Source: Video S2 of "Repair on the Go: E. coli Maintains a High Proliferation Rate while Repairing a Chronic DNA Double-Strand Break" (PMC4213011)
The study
The authors use Escherichia coli carrying a 246 bp interrupted palindrome (PAL) in the chromosomal lacZ gene. During replication it can form a hairpin that the SbcCD endonuclease cuts, giving a double-strand break on one sister chromosome that can be repaired from the other. They test what such a repeated break does to the SOS response, growth, mutagenesis and cell length.

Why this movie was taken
It is one of four time-lapse movies covering the combinations with or without PAL and with or without SbcCD. This strain is PAL− SbcCD+: the nuclease is present but the palindrome is not, so it is a control without the targeted break. Single panel, greyscale transmitted-light images (they look like phase contrast; the text available does not say), with no fluorescent marker visible. The bacteria are the dark rods in the first frame. There are 226 frames; no clock or scale bar is printed, and the frame interval and movie scale are not given in the text available.

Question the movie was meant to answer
How do live cells with SbcCD but no palindrome grow, divide and change in length over time, for comparison with the other three strains?

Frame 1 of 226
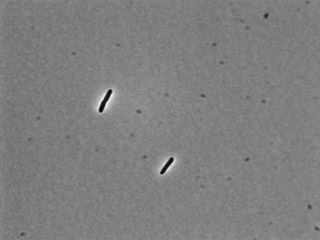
Two isolated *E. coli* cells are about to found separate microcolonies, and they appear to be at different points in the cell cycle. The longer one, about a quarter longer than its neighbour, has a slight kink and narrowing near mid-cell, so it is probably starting to constrict. The shorter one is a straight, smooth rod with no visible septum, as expected of a cell earlier in its cycle. Both are evenly dense with intact outlines, and neither is filamentous.

In general, *E. coli* lengthens by inserting peptidoglycan along its side wall at near-constant width, replicates and segregates its chromosome, then assembles an FtsZ ring at mid-cell that directs septum formation. Division is tied to DNA integrity: RecA filaments on single-stranded DNA trigger LexA self-cleavage, and the SOS response that follows induces SulA, which blocks FtsZ assembly, so damaged cells keep elongating without dividing.

These cells carry SbcCD but lack the *lacZ* palindrome, so the nuclease has no engineered hairpin to cut; only occasional spontaneous damage should need repair. The movie therefore asks how length and division behave without the targeted break. DNA, SbcCD and SOS activity are all unseen here, and one frame cannot show growth, so cell length and the timing of division will be the readouts.

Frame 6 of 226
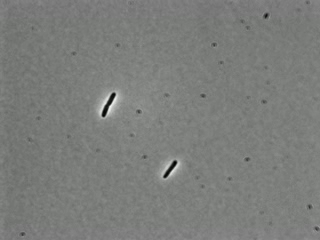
The longer cell is dividing: the slight mid-cell narrowing has become a distinct waist, most clearly by frame 6, which supports the earlier guess that it was starting to constrict. The two halves are nearly equal and still joined in line, so separation is not yet visible. Underneath, FtsZ and its partner proteins are probably directing septal peptidoglycan synthesis inward while the outer membrane is drawn in behind it. A cell with SulA strongly blocking FtsZ would not be expected to constrict like this, although the SOS response itself is not visible.

The longer cell has also lengthened by roughly 5%, consistent with wall growth continuing during constriction. The shorter cell remains a smooth rod without a waist; its gain is only a few percent, close to measurement error, and fits an earlier cycle stage. Both cells shift together by the same amount, which indicates field drift rather than swimming.

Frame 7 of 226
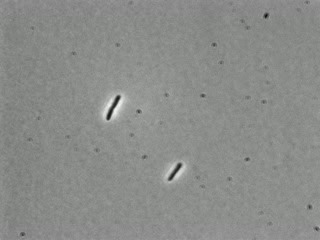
Neither cell visibly advances in its cycle over this single frame step. The longer cell is still one joined pair of future daughters, bent slightly at the division site. Its waist looks shallower than before, but both cells have become paler with broader halos at once, so this is a focus change and not septation reversing. Constriction is therefore probably continuing, with septal peptidoglycan still being built inward, but this frame cannot show how far it has gone or whether the cytoplasms are already separate.

The shorter cell remains a straight rod with no waist, and any gain in length in either cell is within the blur of the outlines. The cells keep the same spacing and orientation as they shift together, which again fits stage drift and not motility. One step is evidently short compared with the division cycle, so the lack of change here says nothing about arrest or SOS induction.

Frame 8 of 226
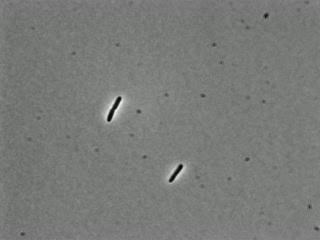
The longer cell is still partway through division. With focus restored, its mid-cell waist is distinct again, which supports the earlier reading that the shallower waist in frame 7 was optical and not a reversal of septation. The two near-equal halves remain in line with a slight bend at the waist and no visible gap, so the daughters have not come apart. Septal wall synthesis is probably still closing the site. Full separation also requires amidases to split the shared septal peptidoglycan, so daughters can stay attached even after their cytoplasms are sealed off, and this image cannot tell those stages apart.

The shorter cell remains a straight rod without a clear waist, and neither cell lengthens measurably over this one step. The persistent constriction argues against a strong SulA block in the longer cell; the shorter cell's lack of a waist is simply uninformative this early.

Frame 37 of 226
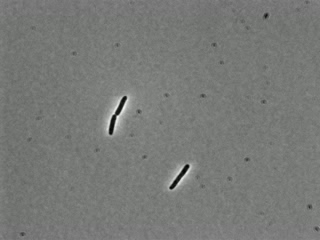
The longer founder has now divided into two sister cells. Its waist deepens into a clear notch by about frame 18, and by frame 37 the new poles are rounded, slightly offset and meet at an angle. Septal wall synthesis has therefore probably finished, and amidases are splitting the shared peptidoglycan. The poles still touch, so a last remnant of wall could link them. The sharper angle probably arises as each sister lengthens and pushes against the other at their junction.

Growth does not pause for division: the sister pair's combined length rises by nearly half, and the undivided neighbour gains a similar fraction. If exponential, that implies a length doubling in roughly 50–60 frames. Each sister is about as long as the neighbour was at frame 8, so the division was near-symmetric.

The neighbour now slightly exceeds the length at which the first cell was constricting, with at most a faint mid-cell narrowing. That is probably ordinary variation in division length; it is not evidence of SulA-dependent filamentation.

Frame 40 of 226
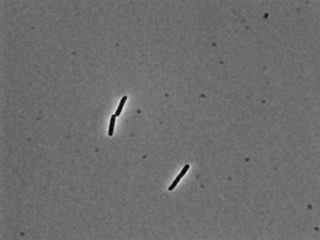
The neighbouring founder now appears to be starting to divide. Its faint mid-cell narrowing becomes a slight waist with a small bend by frame 40, near the middle of the cell, so FtsZ-directed septal wall synthesis has probably begun there. The change is still shallow and needs later frames to confirm it, but it supports ordinary variation in division length over a SulA block. This cell also lengthens by about 5%, close to what a doubling in 50–60 frames predicts.

The two sisters are beginning to slip past each other at their new poles. The lower sister's pole shifts sideways, and the two tips now lie slightly side by side. The pair's end-to-end span grows only about 2%, as expected if some elongation goes into this overlap, although that difference is near measurement error. Growth against surface drag probably pushes the poles aside once amidases have cut most of the shared wall; a small remaining link cannot be excluded.

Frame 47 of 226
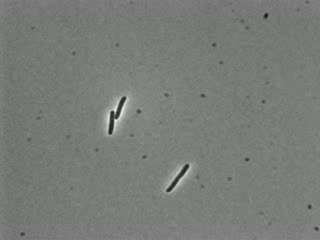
The two sisters are now sliding past each other, and their new poles lie side by side over about a third of each cell's length, up from a slight overlap at frame 40. Each sister lengthens by roughly 10%, yet the pair's end-to-end span shrinks by a few percent, so growth alone does not account for the overlap: the cells are also being drawn alongside each other. The largest slip comes between frames 42 and 43, with slower progress afterwards. A last wall link may have given way then, with lateral adhesion or capillary forces from the surface film aligning the cells, but neither is visible. Such free sliding makes a rigid remaining septal link unlikely.

The undivided founder also gains about 10%, matching a doubling in 50–60 frames. It keeps its slight mid-cell bend and shallow waist, but constriction has not clearly deepened, and the paler, softer image at frame 47 hides small changes. Its division is therefore still unconfirmed, and this short delay does not point to an SOS block.

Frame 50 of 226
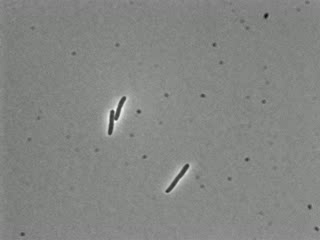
Both sisters are probably starting to divide while they continue to slide alongside each other. A mid-length narrowing appears in each by frame 49, and the upper sister's slight bend lies at this narrowing, so it more likely marks a nascent septum than growth under mechanical constraint. The softer image at frame 50 blurs these waists, so they need confirmation.

The sisters' new length goes into the overlap between them. Each gains roughly 4–5%, yet their outer poles stay almost in place while the inner poles advance past each other, so the overlap rises from about a third to nearly 40% of a cell length. Unlike the abrupt slip at frame 43, this change is gradual and growth alone could account for it. In other *E. coli*, adhesion to the surface is stronger at the old pole (PMC5856753), which would anchor the outer ends; adhesion is not visible here.

The undivided founder lengthens by about 3%, in line with the earlier doubling estimate. Its mid-cell bend and shallow waist persist without clear deepening, and the paler image limits that judgement. Septation therefore remains unconfirmed; three frames of continued elongation do not indicate SulA-dependent arrest.

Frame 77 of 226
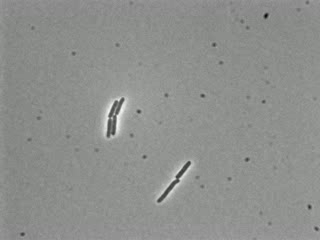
Both lineages have now divided, but the second founder did so later, unequally and beside its earlier narrowing. The two sisters' mid-length waists are clear by frames 51–53, and by frame 77 they form four short cells lying two by two. Their outer poles barely moved while each lineage lengthened by about 45%, so growth of the inner ends accounts for most of the extra overlap, supporting the frame 50 reading.

The founder lengthens at a similar rate, but its mid-length narrowing never closes. At frames 62–64 a separate constriction opens roughly one cell width nearer one pole, deepens by about frame 68, and divides the cell into offset daughters in a roughly 40:60 length split. The old kink is left in the longer daughter, so it was probably a stalled or abandoned division site, or only a bend. Division comes at nearly twice the length at which the sisters divided. Calling this ordinary variation was therefore too confident: a transient SulA block after spontaneous damage, or delayed segregation or divisome assembly, could explain it. Growth continued and septation followed, so any block was temporary.

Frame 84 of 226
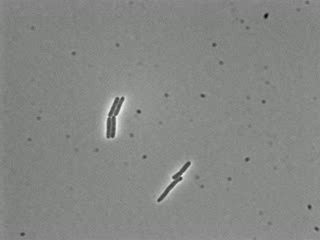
The daughters of the second founder are now slipping past each other, so their new poles no longer meet tip to tip but overlap by about a fifth of the shorter cell's length. Each grows roughly 10%, yet their combined span shrinks slightly, so lateral adhesion or capillary attraction probably helps draw them together. The overlap builds gradually, unlike the first sisters' abrupt slip at frame 43. The freed poles suggest that the septal wall link is cut or no longer rigid. The unequal lengths persist, and the longer daughter has no clear waist yet.

The first lineage's four cells also lengthen by roughly 10%, and the outer ends of the two chains come almost level. Each chain's lagging end advances while its leading end barely moves, bringing the cells into a compact two-by-two block. Close side-by-side packing like this is common in early *E. coli* microcolonies. None shows a clear new constriction. Growth in both lineages still fits a doubling in 50–60 frames, so the late founder's daughters show no lasting growth defect.

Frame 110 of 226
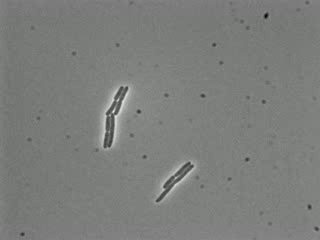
Another division round is sweeping both microcolonies, but size alone does not set its order. In the late founder's lineage, the shorter daughter constricts first: its waist is visible by frame 88 and its halves look distinct by frames 93–97. Its longer sister shows a convincing mid-length waist only by frames 106–110. Unequal birth size therefore did not simply make the larger cell divide sooner; the sisters may differ in chromosome segregation or divisome readiness, though neither is visible. The longer cell's constriction argues against a lasting SulA block.

In the first lineage, both cells of one chain divide or develop deep notches by about frames 93–101. In the adjacent chain, only one cell shows a waist by frames 108–110; its end-to-end partner is still a plain rod. Shared cell-cycle history may keep the first chain's cells close in timing, but the second chain does not follow it.

Cells lengthen by roughly half, suggesting a doubling nearer 45 frames than the earlier 50–60. The late founder's daughters' outer poles stay almost fixed while their inner ends advance, so growth greatly increases their overlap.

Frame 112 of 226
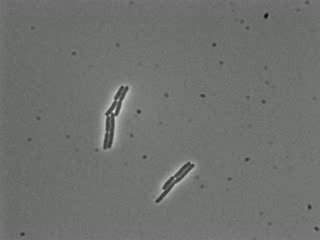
Both microcolonies keep growing, and the adjacent chain's division is now clearer but uneven. Its end-to-end partner cells differ: one shows a more distinct mid-length waist by frame 112, while the other remains a long rod with only a faint narrowing. Septal wall synthesis is probably further along in the first, although sharper contrast in this frame exaggerates the difference. This slightly weakens the idea that shared history keeps cells within a chain in step.

The first colony lengthens by about 2%, roughly as the recent doubling estimate predicts. At its middle junction, the inner poles of two neighbouring cells are slightly more splayed around the pole of the long cell below. Growth probably drives that pole between them like a wedge, since side-by-side cells have little room to extend.

The late founder's longer daughter keeps its waist and slight bend, supporting the earlier call, but its halves are not visibly separate. No cell clearly completes separation in these two frames.

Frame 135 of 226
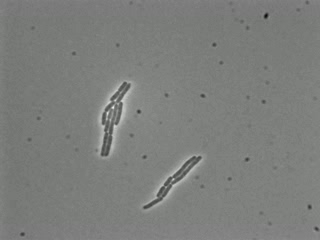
Growth is now reshaping the two microcolonies differently. In the first, the inner cells push farther between the splayed pair, extending the wedging seen earlier until about four cells lie abreast. The displaced outer cell swings aside, curves and then divides at the bend by about frame 133. Much of the growth goes into this overlap, so the colony's span rises only about 15–20%. The late founder's lineage spreads mainly end to end and lengthens by about 45%, nearly matching its growth.

Divisions remain staggered. The first colony's long rod is notched by about frame 122, confirming that its earlier delay was temporary, and an upper-end cell splits by about frame 133. In the late founder's lineage, the longer daughter completes its split by about frame 116, yielding two cells each already as long as many first-colony cells are at division. One of these divides again by about frame 128, only some 13 frames later, as does a neighbouring cell. The other, and the cell beside it at the opposite end, grow by nearly half without clear septa. The first of these becomes conspicuously long, partly because it was born long. Since its equally long sister has already divided, size alone again does not set the order; slow segregation, divisome assembly or SOS could contribute, but none is visible.

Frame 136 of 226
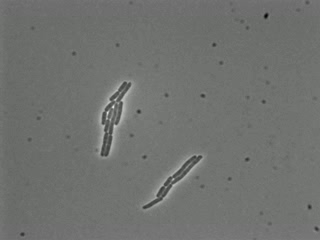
Growth continues at about the expected pace, but no cell clearly gains or completes a septum in this single step. The late founder's lineage extends end to end by roughly 1–2%, near the measurement limit but in line with a doubling in about 45 frames. Its two long cells remain undivided: their slight bends are not convincing constrictions, so the reason they have not divided at this length, whether long birth size, slow septum assembly or SOS induction, is no clearer.

In the first colony, the inner pole of one short cell near the upper end swings slightly outward, so that cell meets its end-to-end sister at a marginally sharper angle. Cells elongating in the crowded middle are probably pushing on that free pole, while the junction between the sisters acts as a hinge. The shift is small and needs later frames to confirm it. The recently divided curved pair stays bent and in contact, consistent with daughters remaining close together after septation.

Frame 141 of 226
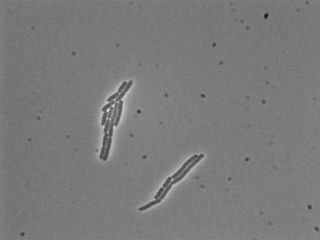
Growth pressure is bending the first colony's crowded middle outward. The short cell near the upper end swings further from the colony axis, confirming the shift suspected at frame 136. In the recently divided curved pair below it, the upper daughter's inner pole slides outward past its sister's, so the pair now meets at a sharp step. The septal link is therefore probably cut or flexible, leaving this junction a weak point that gives way as neighbouring cells elongate.

New constrictions are also appearing: the long cell at the upper end gains a waist, and one of the two lowest cells becomes notched while its side-by-side neighbour stays smooth, so division timing remains uneven.

The late founder's lineage lengthens by about 7–8%, as expected for a 45-frame doubling. Its two long cells elongate at a similar pace but remain bent without convincing septa. Both are now well over the usual division length, although only one has also waited about a doubling time since birth; whether SulA, segregation or divisome assembly holds back their septa remains unseen.

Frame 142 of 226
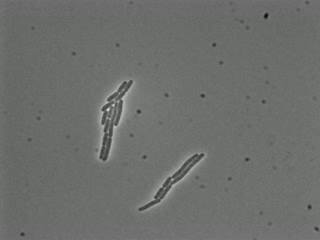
The microcolonies keep growing at their established pace, and no cell clearly completes a division in this single step. The late founder's lineage extends by roughly 1–2% end to end, close to measurement error but as expected for a doubling in about 45 frames. Its two long cells still lie side by side without a convincing septum, so elongation continues without division. One more frame cannot separate a transient SulA block from slow segregation or divisome assembly, or from a long birth length in the cell that arose more recently.

In the first colony, the waist of the long cell at the upper end and the notch in one of the two lowest cells both persist. This supports real, ongoing constriction in each, probably with septal wall still being built, although whether the daughters' cytoplasms are sealed off cannot be seen. The displaced daughter's free pole may edge slightly farther outward, consistent with continued pressure from the elongating middle cells, but the shift is too small to count as a new event.

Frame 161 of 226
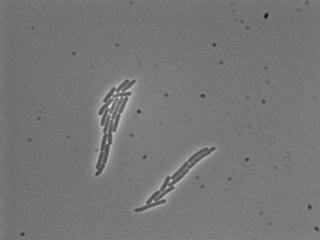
The two long cells in the late founder's lineage have now divided: a waist appears in each by about frame 151, and both are split near their middles by frames 153–158, giving four cells lying two by two. Both reached nearly twice the length at which many others divided, but by different routes. One had waited about 60 frames since its own birth, well over a doubling, so it was genuinely delayed. The other had waited under 40 frames and was long mainly because its late-dividing mother left it long at birth. Any block was temporary: SulA loss after repair, or late segregation or divisome assembly, would all fit, but none is visible. Their daughters are still long.

The lone end cell lengthens by about a third, in line with the 45-frame doubling, and its inner pole slides beneath the neighbouring pair, while the middle cells splay apart. Overlap like this holds the lineage's span to only about 20% growth.

In the first colony, the notched cells complete their divisions. Near the upper end, one freed daughter swings across the colony axis, pushed by the elongating cells below. The smooth lowest cell slides past its neighbour and divides by frame 161, so its later timing was only ordinary stagger.

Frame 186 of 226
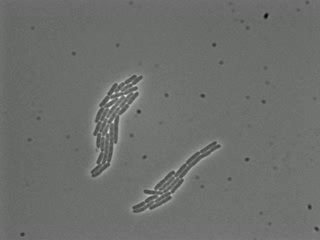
The late founder's once-delayed branch is now returning toward ordinary cell lengths. Its four long-born cells keep elongating, and most are split again by about frames 173–178, only some 20 frames after birth, against a doubling near 45. Cells released from a temporary block probably already carry replicated chromosomes and enough length for a second septum. This qualifies the earlier emphasis that size does not set division order: extra birth length can shorten the next cycle. One long, bent cell there lacks a clear septum, so recovery is uneven.

At the lineage's other end, the lone cell divides by about frame 169 and its inner daughter slides alongside neighbours. Between frames 178 and 182 a short cell abruptly swings outward, probably buckling at a fresh division site under compression.

Both colonies' spans rise under 10%, with much of the growth going into side-by-side packing. In the first colony, the crosswise cell lengthens, turns with its neighbours and divides, while the lower chains slide several abreast. No cell shows sustained filamentation.

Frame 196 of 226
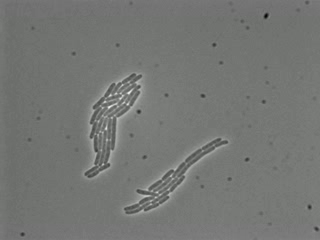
Both microcolonies keep growing and dividing, but they use the added length differently. The late founder's lineage extends end to end by about 15%, close to the 17% a 45-frame doubling predicts. The first colony's span rises only a few percent while its middle broadens: cells there rotate toward the colony's short axis, sharpening the bend between its tilted upper block and its parallel lower chains. Compression probably buckles these packed rods sideways, since growth is cheaper where they can turn.

Divisions remain staggered. In the late lineage, two long cells at the crowded end split near mid-length by about frames 191–196, and a short cell is now set off at the opposite tip. The outward-pointing cell elongates by about 20% without dividing. One lowest cell in the first colony also splits, and its daughters separate at a slight angle. A flank cell there reaches nearly twice its neighbours' length without a clear septum; its delay may be ordinary, and one such cell does not establish SOS.

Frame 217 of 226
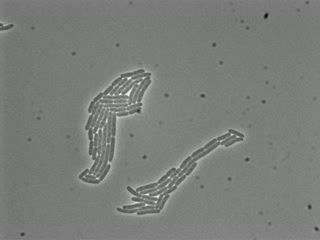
Both microcolonies are now folding at the junctions between cells as growth outpaces their end-to-end spread. Spans rise about 10% in the first colony and 17% in the late founder's, against nearly 40% extra length expected for a 45-frame doubling. In the first, the middle cells lengthen and turn almost crosswise to the lower chains, opening a gap beside the steep upper cells. Below, the elongating chains probably push on the terminal cells, which splay by frame 207 and fold into a hook by frame 217. The late lineage fans out at its crowded end, where one chain bends into a sharp V, while its opposite tip splays from about frame 210.

The first colony's long flank cell divides by about frames 199–202, soon after it was noticed, so its delay was brief. The late lineage's outward-pointing cell also appears split by frame 217. There is no sustained filamentation, though SOS itself remains unseen. From about frame 202, a neighbouring bacterium enters the field, followed by a second by frame 217, probably from another expanding microcolony.

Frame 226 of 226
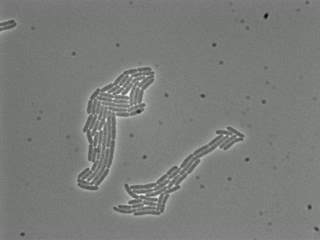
Both microcolonies are still growing and dividing as the movie ends. In the first, the crosswise middle cells now show clear mid-length septa, and the steep cells beside the gap are split and bend at the new junctions. At the crowded end of the late founder's lineage, several splayed rods also resolve into shorter cells.

The late lineage's span rises only about 2% and the first colony's about 8%, against 15% expected for a 45-frame doubling. Much of the growth therefore goes into folding and side-by-side packing. At the late lineage's opposite tip, one cell swings out early in the interval, making an arrowhead; compression probably buckled its pole-to-pole junction. The first colony's terminal hook fills in as cells turn parallel.

Across the movie, two founders yield dozens of mostly short rods. Division was sometimes delayed, but without sustained filamentation, so SbcCD without the palindrome permits continued growth and division. Occasional SOS induction remains possible, and comparison with the other strains must show what the targeted break adds.

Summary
*E. coli* lengthens by inserting side-wall peptidoglycan, then builds a septum, usually near mid-cell. Severe DNA damage can uncouple the two, because SOS-induced SulA blocks FtsZ assembly while growth continues.

Here two founders grow into dozens of mostly short rods. The longer founder is already constricting at frames 1–8 and has two distinct daughters by frame 37. The second divides by frame 77 at nearly twice the length of its contemporaries, in a 40:60 split: its early mid-length narrowing never closes, and a new constriction opens beside it at frames 62–64. Length doubling takes about 50–60 frames early and nearer 45 later. Division is staggered. The second founder's longer daughter splits only by about frame 116; one half divides again by about frame 128, while the other, with a delayed neighbour, stays undivided until frames 153–158. Most of that pair's daughters divide again by about frames 173–178.

Sister cells slip alongside each other from about frame 43, as is typical of *E. coli* on agar (PMC2818839). Later, growth wedges, rotates and folds the chains, so colony span increasingly lags behind total growth. By frame 226 one colony is a bent, tightly packed block and the other a long chain with splayed ends.

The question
Cells with SbcCD but no palindrome grow throughout and divide repeatedly, mostly as short rods. Division timing and length vary: the late founder (frames 40–77) and one granddaughter that waits about 60 frames (to about frame 155) are the clearest delays, and both divided. I saw no sustained filamentation and no clear lysis or lasting growth arrest.

The movie answers the descriptive question clearly for these two lineages; frames 1, 64, 110, 142 and 226 show the course. It answers the comparison only partly. Two founders cannot give a population distribution, absolute rates and lengths are unavailable, and SOS is not reported. The companion movies also show growing, dividing founders, again only two each. Nor can a long cell be read as SOS: in later work with this break, the average lengthening was independent of SulA and reflected delayed completion of division (PMC6959608).

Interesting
1. *A septum beside an older narrowing.* The second founder narrows at mid-length for over 20 frames, then divides about one cell width away. The shift is clear; whether the first site was a failed divisome or only a bend is not. Test: follow FtsZ, a late divisome protein and nucleoids in cells that stall, with and without *sulA*.

2. *Inherited length and rapid catch-up.* Two cells reach unusual length together, but only one waited longer than a doubling; the other was born long. Long-born cells often divide quickly: one about 13 frames after birth, and most of four others about 20 frames, both under half a doubling. This fits adder-like control, in which large newborns divide earlier (PMC5895768), though the exception shows that length is not sufficient. I am moderately confident. Test: plot birth length against added length and interval across many lineages, with replisome and SOS reporters.

3. *Different colony shapes from one strain.* One colony packs and rotates crosswise by frame 196, while the other stays elongated. Early sister slippage, junction strength and old-pole adhesion, which influences microcolony shape in other *E. coli* (PMC5856753), may set this. The shapes are clear, the cause is speculative. Test: vary gel stiffness, surface adhesins or septal amidases across many founders.

